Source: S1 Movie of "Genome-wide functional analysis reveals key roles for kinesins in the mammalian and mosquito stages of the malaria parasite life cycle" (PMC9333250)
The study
The authors tag each of the nine P. berghei kinesins (microtubule motor proteins) with GFP, delete or knock down their genes, and examine the parasites through their life cycle in mouse and mosquito. One gene examined in depth is kinesin-20.

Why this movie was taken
It is the control for an ookinete motility assay comparing kinesin-20 deletion parasites with their parental line. The parasites here are the parental line, WTGFP (kinesin genes intact, expresses GFP). The ookinete is the mosquito-stage form that develops from the zygote; a mature wild-type one is an elongated, banana-shaped cell. A 24 h ookinete culture was mixed with an equal volume of Matrigel, sealed under a coverslip and left to set at 20°C for 30 min. Single panel, grey transmitted light (apparently differential interference contrast), no fluorescence shown; 63× objective. Other cells in the field are not identified by the paper. Methods state one frame every 5 s for 100 cycles, but this file has 200 frames, so its timing is uncertain. No clock or scale bar is visible.

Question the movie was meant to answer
How do control ookinetes behave in Matrigel over time, including any change in position or shape?

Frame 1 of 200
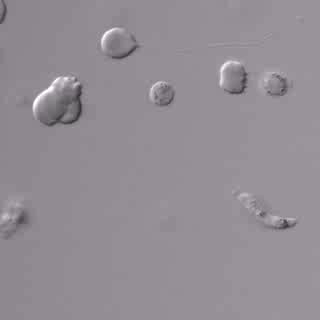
The elongated, curved cell away from the rounded cells is an ookinete, the motile stage that in a mosquito must cross the midgut wall before becoming an oocyst. From other work, ookinetes glide without cilia or crawling protrusions. Micronemes secrete adhesins such as CTRP at the apical end, and myosin A, anchored in the inner membrane complex beneath the plasma membrane, drives actin-coupled adhesins rearward, pushing the cell forward. Subpellicular microtubules running back from the apical ring help maintain its shape and polarity. Kinesins are not the gliding motor, so losing kinesin-20 would more likely affect movement indirectly, through shape or polarity. This parental line sets the baseline, with Matrigel offering something to grip and push through.

The ookinete has already completed its elongation: it is slender, bent and tapered, with dark granules that are probably haemozoin left from haemoglobin digestion in the blood. It narrows near mid-body, perhaps where gel squeezes it, though a bend or tilt through focus could look similar. One frame cannot show whether it is gliding or which end leads. The smooth, lobed and granular rounded cells are probably blood cells and perhaps unconverted parasite stages; they offer stationary references if the gel holds them.

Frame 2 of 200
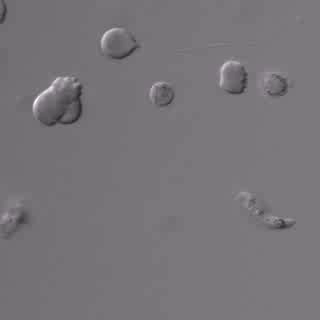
The ookinete has made no measurable advance: both tapered ends and the bend stay in place relative to the rounded cells, which also hold still, as expected if the set gel is gripping them. This does not mean its gliding motor is idle. In other work, wild-type ookinetes in Matrigel average about 6-10 µm per minute, depending on how the path is measured (PMC2742896, PMC4286792), so a 5 s step would carry a cell about 10 µm long only some 5-9% of its length, and the frame interval here is uncertain.

The mid-body now looks almost interrupted, but the whole field has darkened and lost contrast, so this is not evidence that the cell is pinching or dividing. The narrowing noted earlier persists in the same place. Whether it is a gel constriction will show only if the ookinete moves: a constriction should stay fixed in the gel while the body slides through it.

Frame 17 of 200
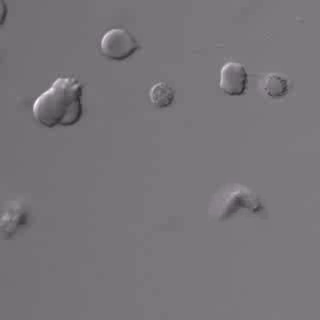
The ookinete is now gliding, and its direction reveals its polarity: the end nearer the rounded cells leads, so it is presumably the apical end. The rear is drawn forward by about half a body length while the rounded cells stay put, which rules out drift of the gel. If frames are 5 s apart, that is roughly 4-5 µm per minute in projection, a little below the 5.8-6.8 µm per minute averages reported for wild-type ookinetes in Matrigel (PMC2742896, PMC3402405), as expected if part of the movement is in depth and goes uncounted.

The body first straightens out its original bend, then the front swings into a sharp turn the opposite way, with the rear following. The front blurs as it leaves the focal plane, so its broad, hazy outline is not swelling. A curved cell turning about its long axis on a corkscrew path, as described for ookinetes, would probably produce both the reversed bend and the focus change, though deflection by the gel could contribute. The blur leaves the gel-constriction idea unresolved.

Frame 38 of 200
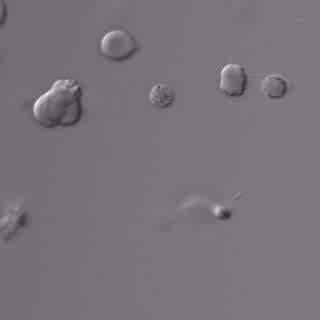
The ookinete keeps gliding while steering through the gel in depth. Its leading end first shows as a compact, rounded profile, probably the body seen nearly end-on where it bends through the focal plane. The rear portion then shortens and fades toward that profile, and a hazy arm extends beyond it on the far side. The cell has therefore not rounded up; it is threading through the bend, its rear following roughly where the front went. The rounded cells stay nearly in place and in focus, so this is the ookinete's own movement.

This new turn strengthens the corkscrew interpretation, though one focal plane cannot give its handedness. In other work, the twist is attributed to motor force applied along a curved, chiral cell. Projected advance is roughly half a body length or more, an underestimate if it also moves in depth. A thin streak left where the rear had been may be shed adhesin and membrane or disturbed gel. The constriction idea remains untested.

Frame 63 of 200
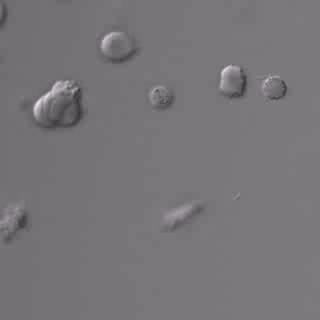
The ookinete completes its passage through the bend. Where its body crossed the focal plane, the compact profile stays in place but shrinks to a small ring and vanishes, as expected if a tapered rear is being drawn through after the front. This supports the threading reading and argues against rounding up: the rear passes through the same point in the gel as the body ahead of it.

The whole cell, now out of focus, first lies as a smooth arc, bending back in the opposite sense to the turn at the profile, then becomes shorter and straighter. Its rear keeps advancing while the leading end gains little ground in projection. Since a gliding ookinete is not known to contract, the front is probably turning again along the depth axis, so that forward travel no longer shows from above. Repeated turns in depth fit a corkscrew path driven by steady rearward adhesin transport. The streak stays fixed as the parasite leaves it, so it is held in the gel, though its nature remains unknown.

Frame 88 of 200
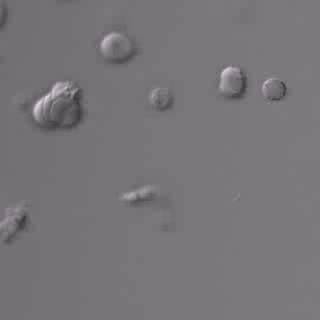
The ookinete climbs or dives out of its turn and re-enters the focal plane front first, now heading away along a new course. The rear fades while a faint patch appears ahead of it; that patch sharpens into the slender, granular front, and the rest trails behind as a hazy, hooked arc. The two visible portions are thus one bent parasite, not two cells or a division.

The leading end now lies about two-thirds of a body length from where it last seemed to stall, and perhaps nearly a whole length if measured around the hook, consistent with sustained gliding near the earlier rate if frames are 5 s apart. The hook seems to end at a faint dark spot that was already there before the parasite arrived, so the spot is probably debris and the true rear tip cannot be placed exactly. Leaving the plane and returning strengthens the corkscrew reading.

Neighbouring cells change focus slightly, so small focal drift may explain the streak's fading, but not the ookinete's relocation. Its re-emerging front remains slender, with no sign of lasting rounding.

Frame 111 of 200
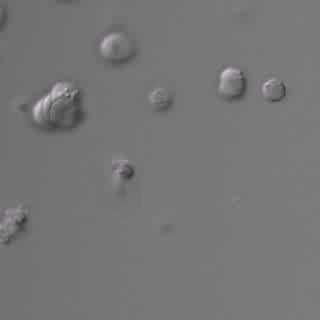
The ookinete glides into another steep turn and again steers through the gel in depth, now toward the lobed cell cluster. Its front leaves focus as a hazy arm, then returns as a small point that widens into a compact, round profile, as expected when a tapered tip crosses the focal plane ahead of the thicker body. The rear follows around the bend and disappears from its old position. Haze now lies on both sides of the granular profile, so the cell is probably threading through the plane rather than rounding up.

In projection, the turn is opposite to the preceding one. Alternating bends and repeated crossings in depth fit a corkscrew path viewed partly from the side, probably produced by steady motor force along a curved, chiral cell. In other work, ookinetes and their microtubule array share a left-handed twist that matches their left-handed helical path (PMC4286792); the handedness here cannot be read without knowing which way depth runs.

The leading end covers roughly two-thirds of a body length along its projected path, so gliding continues at about the earlier rate. The faint spot on the former track stays behind, as expected of debris held in the gel.

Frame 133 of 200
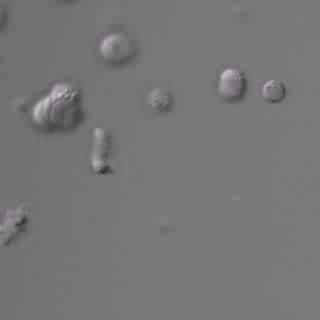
The ookinete levels out of its dive and then steers sharply again, showing that the compact profile was a bent cell crossing the focal plane. Its front spreads out from that profile toward the lobed cluster while the trailing haze is drawn in, and most of the slender body briefly lies in focus. Only about 60% of its original length shows at that moment, and the leading end is rounded, so the front is probably already tilted into depth. The front then swings through roughly a right angle and points up beside the cluster. A visible gap remains as the turn starts, so contact did not cause it.

The corner stays nearly fixed in the gel while the body slides through it, the front arm lengthening as the rear arm shortens. The bend therefore passes backward along the cell, as expected if rearward adhesin transport pulls a flexible body along its leader's path. The front emerges from the rounded end as haze, so this turn also has depth, fitting the corkscrew. Dark granules, probably haemozoin, trail at the rear. The front gains nearly half a body length between levelling out and the end of this interval, so gliding remains vigorous.

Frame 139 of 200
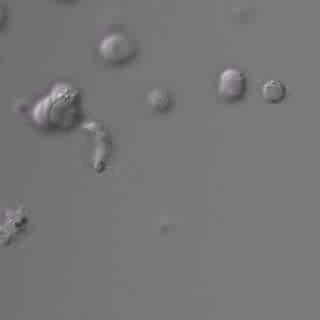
The ookinete turns again, in the opposite sense to its last turn, and its slender leading end hooks toward the lobed cluster. The front bends while a gap still separates it from the cluster, so contact did not start this turn either. Its tip then reaches the cluster's shaded edge in projection, although the two may lie at different depths and nothing here suggests attachment or entry.

The front gains about a fifth of a body length, and the rear keeps pace: the hazy tail beside the granular end is drawn around the previous corner, leaving a narrow, rounded tip. The visible length hardly changes, so the cell is sliding along its own bent track rather than growing or stretching.

Turns in this sense have now recurred about every 25-40 frames, each followed by one the other way. That regularity is what a helix seen side-on would give: roughly 2-3 min per turn if frames are 5 s apart, between the 1.6 min reported in Matrigel and 3.7 min in mosquito midgut (PMC4286792). The microtubule-supported body flexes without losing its slender form. The narrow front could be natural apical taper or gel squeezing; following the bend will help distinguish them.

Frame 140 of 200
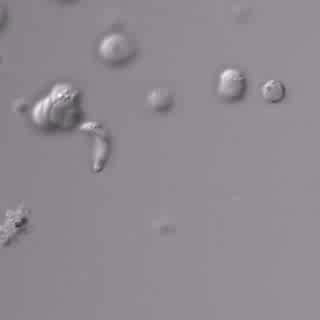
The ookinete keeps bending toward the lobed cluster, but one step adds little. Its leading tip creeps forward by only a few percent of its length, lying against the cluster's edge in projection, while its rear stays almost in place. The cluster does not shift or indent, so there is still no sign of pushing, attachment or entry. A small step like this is compatible with continued gliding and does not show that the cell has slowed.

The front arm and the thicker body now look joined by a thin, faint link at the bend. The body may be squeezed through a narrow gap in the gel there, and ookinetes are known to constrict as they migrate (PMC3402405). A tilt through focus could look similar, as could the bend's orientation, because cell edges running near the direction of the optical shading lose contrast. The field has also brightened, so this is not evidence of pinching or division. If it is a gel constriction, it should stay put while the thicker granular rear narrows to pass through it.

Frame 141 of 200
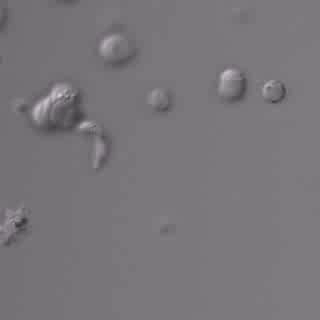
The ookinete probably keeps gliding around the bend toward the lobed cluster, with its rear now following the front. Both ends shift along the curved body by roughly a twentieth of its visible length while the rounded cells stay put. The step is close to the limit of what can be measured, but a few percent of body length is what the usual wild-type rate would give if frames are 5 s apart. Similar small shifts at both ends suggest that the cell is being carried forward by its motor, not stretching or contracting.

The tip overlaps the cluster's edge slightly more in projection, yet the cluster does not visibly deform, so the parasite could be sliding against it or passing at another depth. The bend stays nearly in place, with its faint link still visible, but the thick rear has not reached it, so the constriction idea remains untested. The rear's thinner look and less distinct granules come with an overall loss of contrast and do not show a change in shape.

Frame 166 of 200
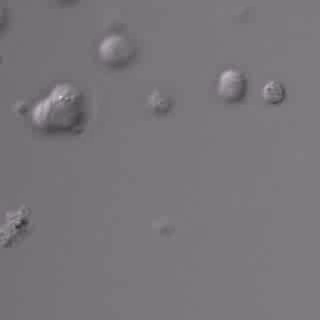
The ookinete keeps gliding and passes out of view at the lobed cluster, front first, most likely above or beneath it in the gel. Its rear is drawn around the bend, and the curved body straightens as it follows the front. The rear, still carrying its dark granules, is the last part to overlap the cluster's edge, leaving only a faint trace there. The cluster stays in place. The lobe being crossed loses its lower corner while the parasite overlaps it and shows its rounded outline again afterwards, which could be simple overlap or a brief, reversible indentation. Nothing shows entry into the cluster's cells, although one focal plane cannot exclude it.

The rear covers roughly 70% of a full body length along its path, close to or slightly below the earlier rate if frames are 5 s apart. Its projected advance is faster at first and slower near the cluster, probably because the cell dives, though real slowing from contact is possible.

The faint link at the bend disappears as the body slides through, without a clear waist in the thick rear, so the gel-constriction idea weakens; a tilt through focus, or the low contrast of edges running along the optical shading direction, fits better.

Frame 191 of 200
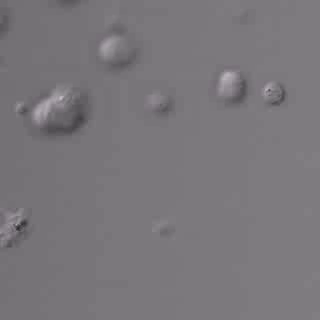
The ookinete's last visible part is drawn out of view early in this interval: the faint trace of its rear at the lobed cluster's edge fades within the first few frames, and no recognisable ookinete emerges on any side afterwards. At its earlier pace it could have moved about another three-quarters of a body length if frames are 5 s apart, so it has probably continued in depth, above or below the cluster, but a stalled cell hidden there would look much the same. The focal plane has also been shifting slowly and steadily away from the cluster, which would help hide a parasite there. The cluster keeps its position and lobed outline, and its hazier edge follows that focal shift, so it is not evidence of invasion.

The other cells remain held by the gel. The small round cell beyond the smooth oval one shows dark granules, perhaps haemozoin, that hold their places and change only gradually. That fits the focal plane moving through a stationary cell better than granules jostling inside it.

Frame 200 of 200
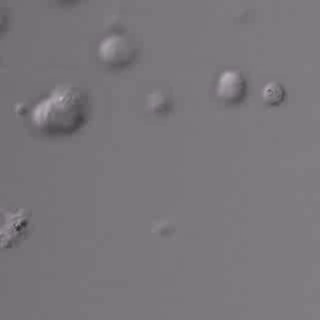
The ookinete does not reappear by the end of the movie: no slender body or tip emerges around the lobed cluster, whose lobes keep their outline and position. At its earlier pace, nine frames would carry it only about a quarter of a body length if they are 5 s apart, so it could still be gliding out of focus above or below the cluster. A stall, or even entry into the cluster, cannot be excluded.

The rounded cells again stay held by the gel. The granules in the small round cell keep essentially the same arrangement, with only the slow changes expected as focus drifts, so there is no sign that this cell or its contents are actively moving.

As a baseline, this control ookinete was motile for as long as it could be followed, repeatedly bending and changing depth while its body stayed slender. Its regularly alternating turns fit corkscrew gliding by a flexible, polarised cell, the typical wild-type behaviour in Matrigel (PMC3402405), though one focal plane cannot establish the full path. Any effect of losing kinesin-20 requires the mutant comparison.

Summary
The ookinete glides through the gel as a slender, flexible, polarised cell. From other work, an actin–myosin motor beneath its membrane pulls secreted adhesins rearward, while subpellicular microtubules support its shape. Times assume 5 s per frame, which is uncertain. The ookinete shows no measurable advance between frames 1 and 2, but by frame 17 (about 1.3 min) it glides with a consistent leading end, presumably apical. From frames 17 to 88 (to about 7 min) it bends, threads through the focal plane and returns on a new course. After another deep turn by frame 111, it levels out and turns sharply near the lobed cluster around frame 133 (11 min), then hooks toward it by frames 139–141. Its turns alternate in sense, repeating about every 25–40 frames (2–3 min), so its projected track is a regular wave. By frame 166 (14 min) it has passed almost entirely out of view at the cluster, and it does not reappear by frame 200 (16.6 min). Its motor is not visible, so adhesin transport is inferred from the movement.

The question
The movie answers the question partly. The control ookinete clearly moves: between frames 1 and 141 it travels roughly 2.5 body lengths in projection, while rounded cells shift by a tenth of one or less. Net projected speed is probably 2–3 µm per minute, and about 4–5 µm per minute along the wavy projected path, if frames are 5 s apart and the cell is 10–12 µm long; reported wild-type averages in Matrigel are about 6–10 (PMC2742896, PMC4286792). Frames 17, 38, 88, 133 and 141 show reversible bending and depth changes without lasting rounding or division; its compact profiles fit a tilted cell. Corkscrew gliding is likely, but one plane cannot prove it or give its handedness. Its behaviour after disappearing is unknown, and one parasite cannot establish the population's speed or kinesin-20's role.

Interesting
1. The ookinete makes steep, regularly alternating turns, some before projected contact with the cluster (frames 133–139). Chiral gliding could generate them, though gel structure could steer too. Their regularity makes me moderately confident that they are intrinsic. In other work, ookinetes that lose their normal shape after deletion of the pellicle protein IMC1h glide in straighter lines (PMC3402405), so shape changes in a kinesin mutant could alter the path as well as the speed. Three-dimensional tracking in gels of different density would test this.

2. The ookinete disappears at the lobed cluster (frames 166–200). It probably passes above or below; attachment, stalling or entry is possible, and steady focal drift away from the cluster helps hide it. Confidence is low. Z-stacks using the parasite's GFP and a host-membrane dye would distinguish these.

3. A thin streak appears in line with the departing rear (frames 32–38), stays fixed in the gel and later fades. It could be an adhesin or membrane trail, or a gel fibre. The parasite's front already covered that place in frame 1, so the movie cannot show whether the streak was there beforehand. Confidence in a trail is low. Live surface-adhesin labelling with gel-fibre imaging would test it.

